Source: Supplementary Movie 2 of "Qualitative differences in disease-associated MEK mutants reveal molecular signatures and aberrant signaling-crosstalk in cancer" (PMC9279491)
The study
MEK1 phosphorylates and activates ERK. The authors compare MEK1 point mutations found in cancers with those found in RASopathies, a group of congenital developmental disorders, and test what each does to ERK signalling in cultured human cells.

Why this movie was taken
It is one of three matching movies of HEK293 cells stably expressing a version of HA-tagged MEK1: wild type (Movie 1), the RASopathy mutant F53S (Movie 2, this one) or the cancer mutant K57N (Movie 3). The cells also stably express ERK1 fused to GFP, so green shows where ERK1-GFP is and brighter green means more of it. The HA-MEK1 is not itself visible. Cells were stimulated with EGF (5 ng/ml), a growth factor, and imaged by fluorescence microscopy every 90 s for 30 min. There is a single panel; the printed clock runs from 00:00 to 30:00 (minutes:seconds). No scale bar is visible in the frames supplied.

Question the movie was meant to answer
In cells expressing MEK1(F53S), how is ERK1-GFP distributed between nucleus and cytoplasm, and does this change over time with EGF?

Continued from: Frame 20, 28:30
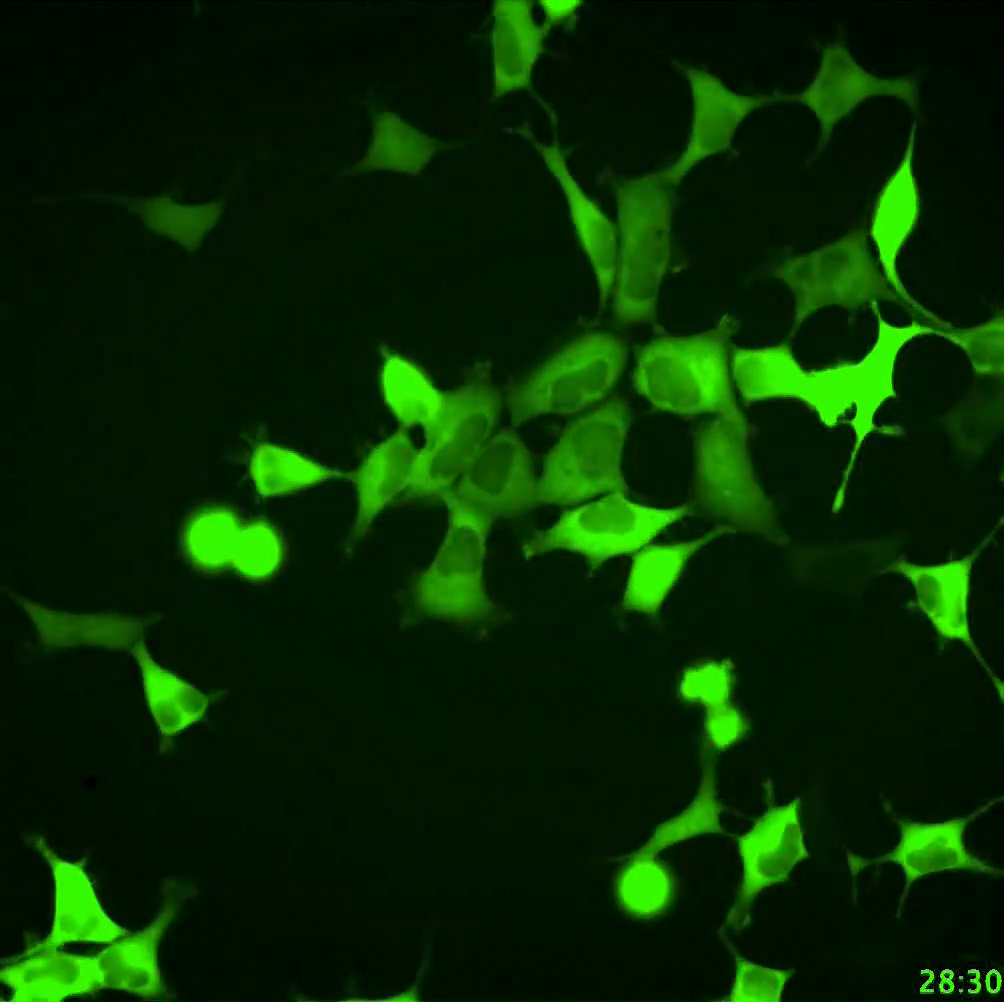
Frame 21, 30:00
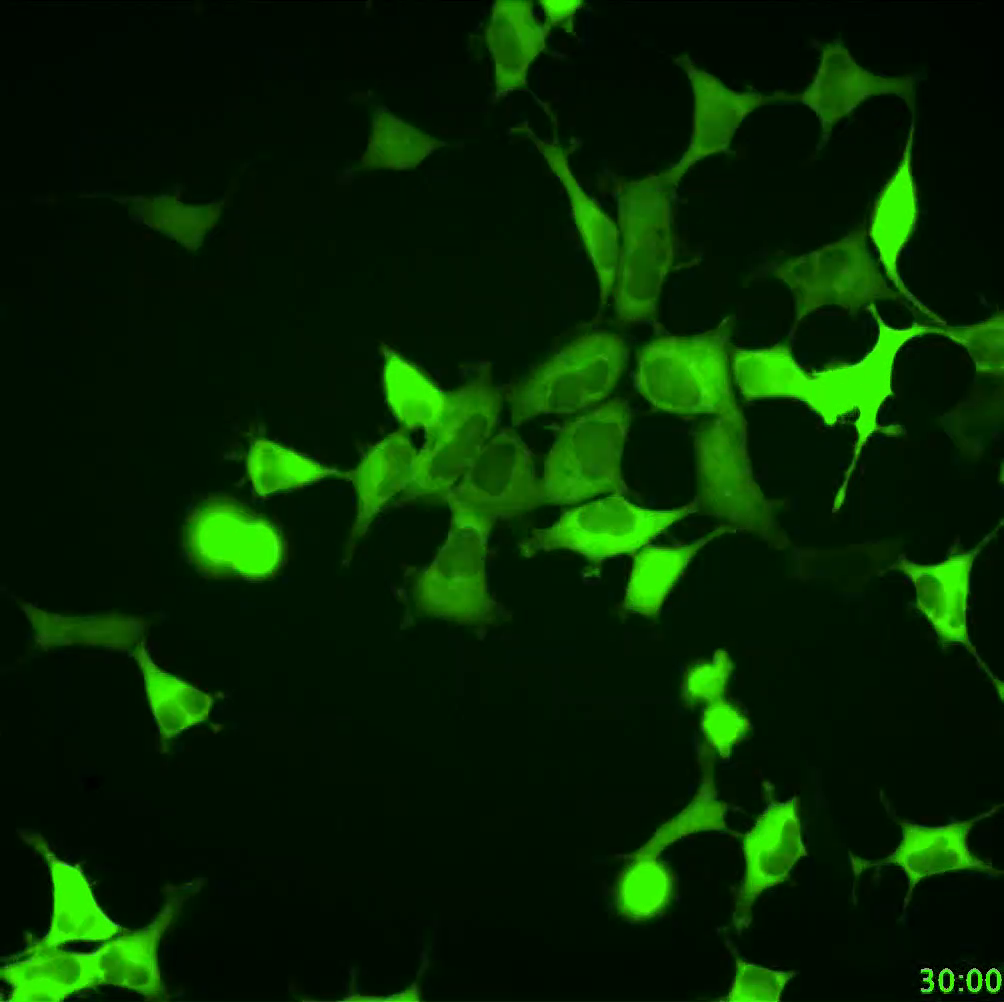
ERK1 has largely settled back into the cytoplasm by the end of the movie. Nuclei in the central cluster stay clearly dimmer than their cytoplasm, at about 0.67 of its level against 0.62 at the start, and exclusion does not visibly deepen in these last 90 seconds. Export and MEK anchoring now probably dominate over import. Recovery is still incomplete across the population: the tall cell above the cluster excludes ERK1 less than it did at the start, and the cell at the right edge of the cluster, which was nuclear-bright from the first frame, is still so. The strong expressers near the lower right also have dark nuclei, but they never filled evenly, so they are not evidence of return. Overall, most cells with MEK1(F53S) hold ERK1 in the cytoplasm, release it within minutes and then recapture it gradually. Whether F53S alters this timing needs the wild-type movie, and endogenous MEK also contributes.

The dividing cell's two lobes are now joined only by a narrow neck, as expected if the contractile ring is still closing. The upper lobe pushes out a blunt bleb, and the lower one becomes angular. Polar blebs can relieve cortical pressure during cytokinesis, but without a DNA marker, apoptotic fragmentation is not fully excluded.

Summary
EGF activates RAS, RAF, MEK and then ERK. From other work, anchors including MEK hold inactive ERK in the cytoplasm, and phosphorylated ERK lets go and can enter the nucleus (PMC6429060). In these MEK1(F53S) cells, ERK1-GFP began mainly cytoplasmic, with sharply bounded nuclei at about 0.6 of the cytoplasmic level that persisted to about 04:30. Between 06:00 and 07:30 most scorable nuclei filled, each within one or two frames but not in step, as nuclear signal rose and nearby cytoplasm dimmed. Late cells followed by about 10:30. Nuclei in the central cluster reached about 1.1–1.2 times nearby cytoplasm, partly through cell thickness, and were near-even by 13:30–18:00. Exclusion faintly reappeared in the cluster by 15:00 and at the top edge by 18:00, deepened through 24:00, spread to most upper cells by 28:30, and held at about 0.67 at 30:00. Probably, phosphatases lowered ERK phosphorylation and MEK recaptured and exported ERK1, though neither step is visible. Meanwhile, margins ruffled from 04:30, many cells contracted by 12:00–15:00, and some extended again later. One rounded cell apparently divided from 25:30.

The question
With MEK1(F53S), ERK1-GFP starts mainly cytoplasmic (00:00), becomes roughly even between nucleus and cytoplasm (07:30–18:00, with return starting in some cells at 15:00), then largely returns to the cytoplasm (24:00–30:00). The redistribution is therefore transient: quick to start and slow to reverse. In the wild-type movie, scorable nuclei also start dim and fill by 06:00–07:30, but most exclude ERK1 again by 10:30–12:00. In the K57N movie, nuclei are as bright as or brighter than the cytoplasm from the first frame, brighten further around 07:30, and never become dark. So F53S resembles wild type at rest and in speed of entry, but holds ERK1 out of exclusion about ten minutes longer. With one field each, this comparison is suggestive. Saturated cells cannot be scored, and contraction and focus blur some nuclei. Without an unstimulated control the movie cannot show that EGF caused the change, and localization does not measure ERK activity.

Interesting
First, some bright cells near the lower right and lower left kept excluding ERK1 while most nuclei filled. Abundant ERK1-GFP may exceed what MEK can phosphorylate, or EGF response may vary. Confidence is moderate for the pattern and low for the cause. Test: per-cell GFP level against nuclear ratio, followed by phospho-ERK and HA staining of the same cells.

Second, many cells ruffled just before ERK1 entry, then contracted and later partly re-extended. EGF signalling could drive all three, perhaps with ERK promoting contractility, but light stress is possible. Some cells in the K57N movie also pull in after the early minutes, so the shape change is not special to F53S. Confidence is high for the shape change, low for the link. Test: no-EGF imaging, MEK inhibitor and ROCK inhibitor.

Third, several upper cells filled earlier than the cluster interior yet returned ERK1 later, so nuclear dwell time differs between cells; the top-edge cell, which returned early, shows position alone does not decide it. Phosphatase levels, cell contact or expression could differ. Confidence is moderate, as focus varies. Test: a nuclear marker with an ERK activity reporter, with and without DUSP inhibition.

